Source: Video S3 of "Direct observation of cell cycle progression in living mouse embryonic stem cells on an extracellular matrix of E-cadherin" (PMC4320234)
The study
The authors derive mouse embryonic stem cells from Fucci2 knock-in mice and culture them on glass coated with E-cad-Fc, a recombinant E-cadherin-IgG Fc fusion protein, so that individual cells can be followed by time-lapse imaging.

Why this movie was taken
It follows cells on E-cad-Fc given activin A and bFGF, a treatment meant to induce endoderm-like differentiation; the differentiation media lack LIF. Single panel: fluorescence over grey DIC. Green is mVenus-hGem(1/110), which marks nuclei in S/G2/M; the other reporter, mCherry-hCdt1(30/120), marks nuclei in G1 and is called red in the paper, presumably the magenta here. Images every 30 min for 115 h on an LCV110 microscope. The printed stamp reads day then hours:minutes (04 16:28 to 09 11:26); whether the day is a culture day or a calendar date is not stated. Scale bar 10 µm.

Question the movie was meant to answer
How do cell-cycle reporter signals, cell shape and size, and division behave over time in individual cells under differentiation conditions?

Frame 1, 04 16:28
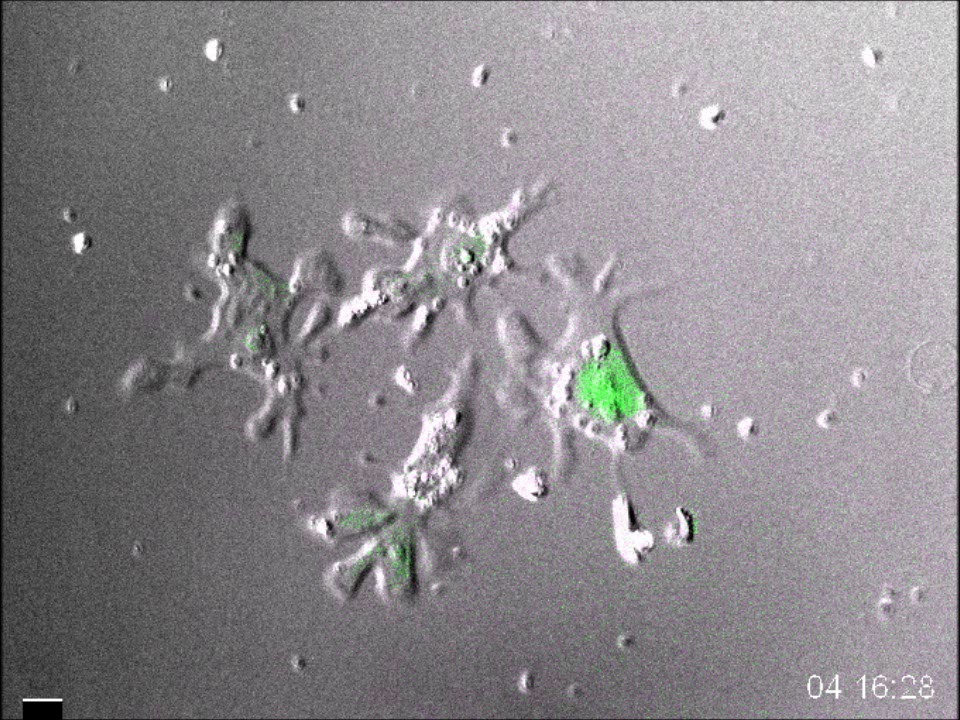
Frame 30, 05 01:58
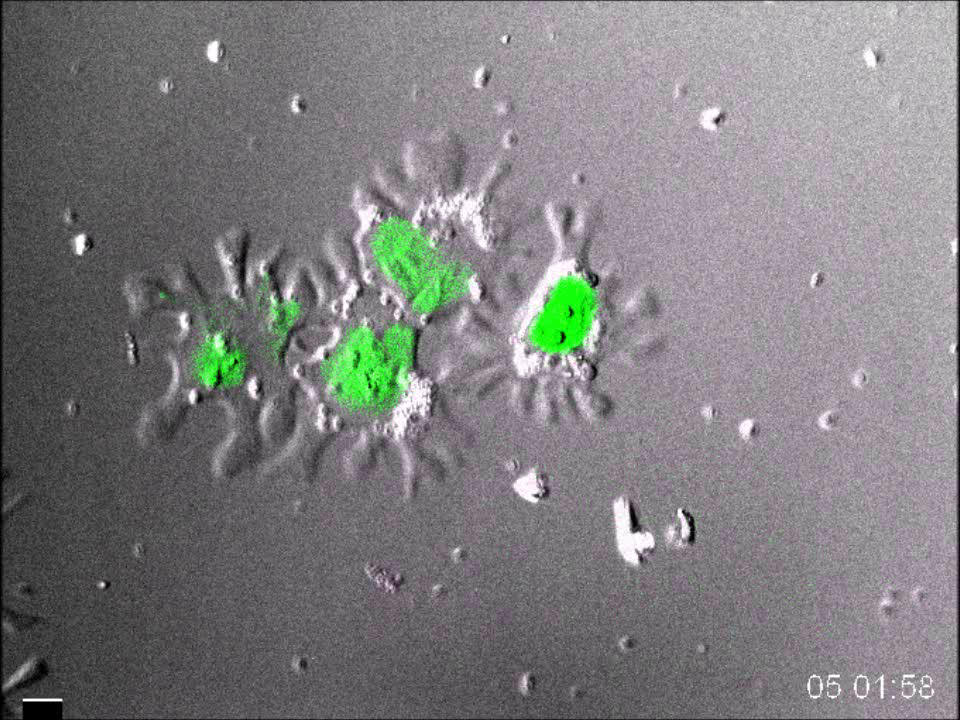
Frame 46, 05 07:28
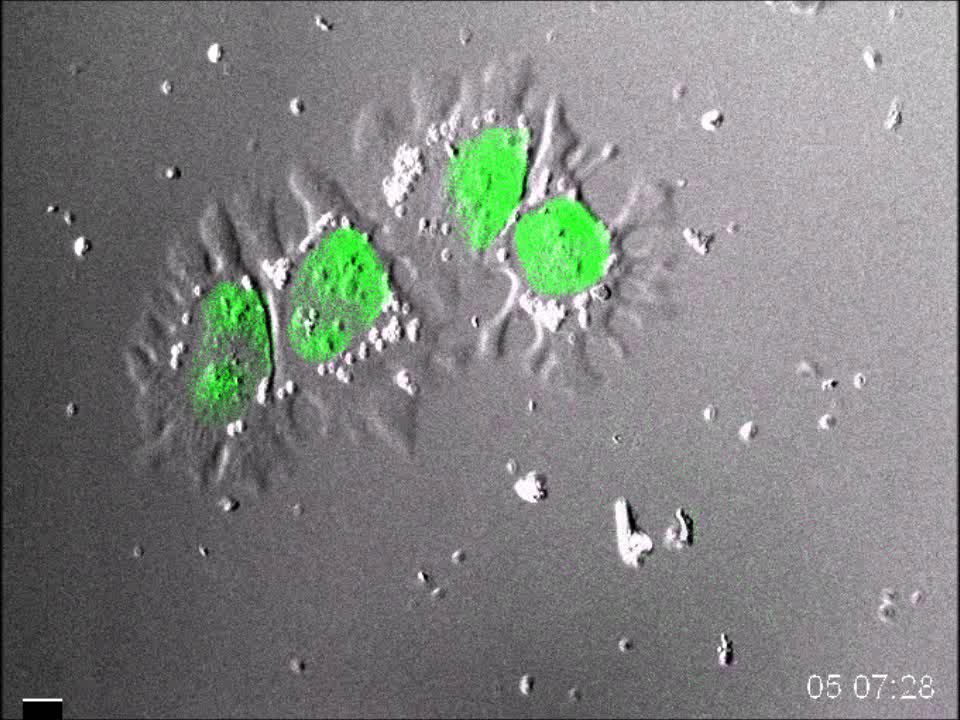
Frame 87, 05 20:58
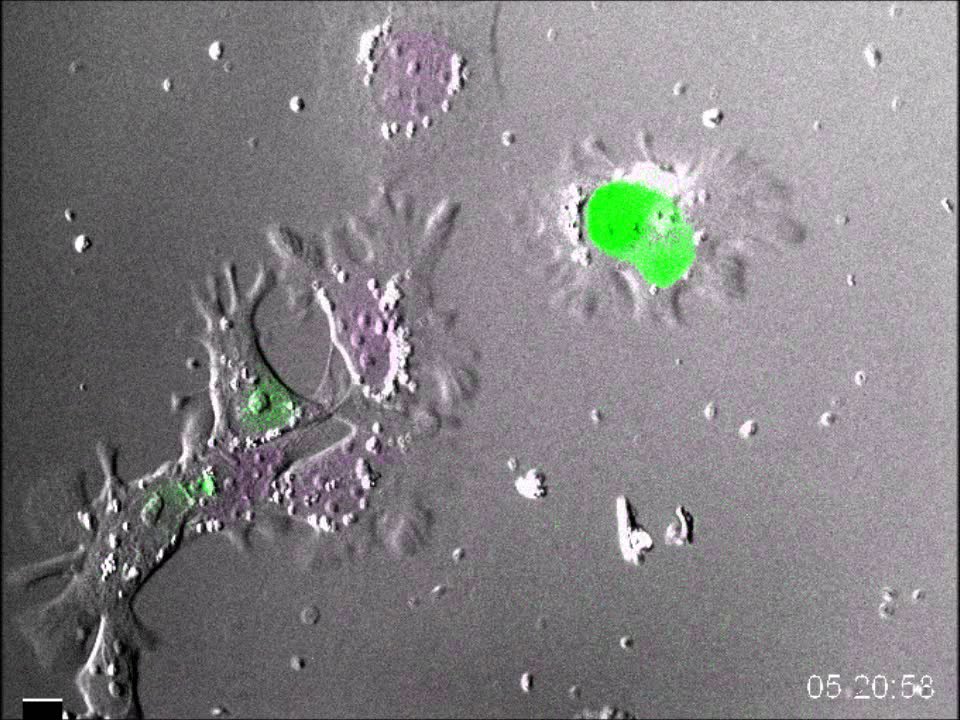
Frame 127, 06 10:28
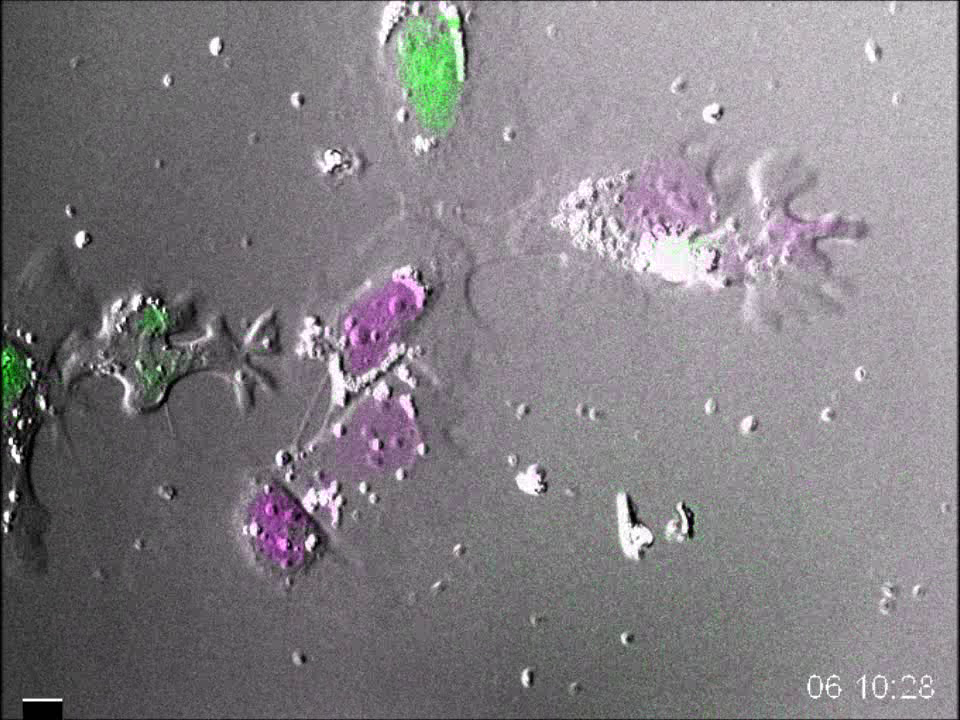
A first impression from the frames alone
Each founder nucleus becomes two-lobed shortly before its mitosis. Frames: the leftmost nucleus is a dumbbell near 05 06:58 and divides about 2 h later. The middle nucleus is smooth at 07:28, two-lobed at 09:58 and divides after 12:28. The upper nucleus is a smooth oval at 09:58, appears as two mVenus patches at 12:58 and divides after 13:58. The right-hand nucleus is two-lobed from 05 20:58 to 06 00:58 and is rounded at 03:58. The notes treat these as separate strain events; together they show a repeated sequence in four of four cells. Knowledge: centrosome- and dynein-driven envelope invagination occurs in prophase, but usually over minutes. Inference: an hours-long, late-G2 nuclear reshaping may exist in spread ES cells, perhaps from early centrosome separation, softening of the envelope or rising contractility. Caveat: nuclei were also irregular in the first hours, so random deformation could coincide.

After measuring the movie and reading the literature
Stem-cell nuclei deform often, not specifically before division
The nuclei of these spread mouse stem cells are sometimes two-lobed before they divide, but in three of the four cells followed they were about as misshapen many hours earlier, so the movie does not show a reshaping step that announces division.

The decisive test, nuclear shape aligned to mitosis, came out against the claim: the last three hours were the most lobed period in one of four cells. Tests of cause (envelope and centrosome markers, inhibitors, z-sections) cannot be run on this movie.

A dividing cell must dismantle its nucleus, and in several cell types the envelope is known to dent shortly before. The first reader proposed something slower: that each of four founder stem cells makes a two-lobed nucleus in its last hours before mitosis.

The snapshots are genuine. Left, middle and upper nuclei show waists, patches or dumbbells at about the named times, and the right one shows two overlapping bodies. What fails is the timing. I removed repeated frames, masked each nucleus and measured how far its outline departs from convex. The left nucleus was lobed from about nine hours before rounding and was no worse at the end. The upper was as lobed nine to twenty hours before, became smooth, then lobed again. The middle was least convex early and compact in its last ninety minutes. Random three-hour windows look as lobed as the real pre-mitotic ones about one time in three (p=0.34; 0.17-0.62 with other masks or windows). The measure detects obvious cases, but four cells give little power and dim early frames add noise.

Some numbers favour the reader. The upper nucleus went from none of six lobed frames to five of six in its last three hours. The left was lobed in 18 of 18 frames of its last nine hours but 5 of 13 before. The right was nearly always smooth until its last eight hours. These onsets do not agree, and the middle cell opposes them. The right nucleus is also display-saturated, lies beside an attached white body and may be folded in height; its division leaves two daughters.

In Video S2, same substrate, neither of two dividing nuclei becomes two-lobed in its last hours. The MEF movie is too crowded to test.

The simplest account is that flat nuclei in these four crawling, spiky cells deform on and off through S and G2. That softness and cytoskeletal pulling cause it is untested. Irregular nuclei are described for undifferentiated mouse stem cells (PMC5237523), late-G2 shape instability is published (PMC10338514), and notched nuclei appear in the paper's Figs 1, 2 and 4, though its text does not discuss them. The pre-mitotic sequence is not supported.

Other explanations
1. A true hours-long late-G2 reshaping programme (the reader's reading). For: U's last 3 h, R's last ~8 h, L's last 9 h. Against: no common onset, M opposite, U as lobed 9-20 h before, S2 0/2, p=0.17-0.62. Needs: many more cells, S-phase and G2 separated (mVenus does not separate them), centrosome/lamin markers; none can be run here. About 8%.
2. Prophase envelope invagination by centrosomes/dynein or chromatin condensation. For: known in other cells; S2 lower nucleus dips to 0.90 in its final frame. Against: lobes begin hours earlier and come and go; M is compact at the end. 30-min sampling cannot resolve prophase. About 3%.
3. R only: a folded or piled-up nucleus, two nuclei, or indentation by the white body beside it. For: debris arrives at frames 54-55 and stays attached; layers suggest overlap in height. Against: debris was present about 10 h before clear two-body frames; one division leaves two magenta daughters, which makes two nuclei less likely but does not exclude it. Not testable without z-sections.
4. Imaging artefact (dim signal, focus, clipping) making gaps in the mVenus mask. Contributes to early frames and hides structure in R, but bright outlines at frames 43, 58, 63 and 91 are real shapes. About 5% for lobing as a whole.

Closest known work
Nearest for what remains: PMC5237523 (opened): undifferentiated mouse ES nuclei are flattened and irregular, endoderm nuclei rounder. Same: ES cells with irregular nuclei. Differs: no live cell-cycle timing. 
Nearest for the claim: PMC10338514 (opened): nuclear shape fluctuations rise in late G2 and prophase, with inward invaginations growing towards envelope breakdown, linked to chromatin condensation. Differs: small quantified fluctuations, not hours-long two-lobed ES nuclei.
PMC10978034 (opened): review of G2-M nuclear mechanics, including prophase centrosome invaginations.
PMC7262599, PMC10791920, PMC1762325: search abstracts only.
Left as new: only live, reversible lobing in four cells on E-cad-Fc, a descriptive detail, not the pre-mitotic timing.

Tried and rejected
Lobe and component counts agreed with solidity and added nothing. Internal brightness contrast: clear late rise only in R. Three further mask settings: same conclusion. A first combined script returned no output and was rerun as checks. Later cycles as extra tests: U's green daughter stays one body in frames 126-189 but no division was followed, so not usable. Magenta G1 nuclei seen there are mostly smooth ovals, some notched or elongated (by eye, not measured); this mild contrast with the founders favours a phase or differentiation effect, but they are older cells and not a fair G1 control. No power calculation was made.

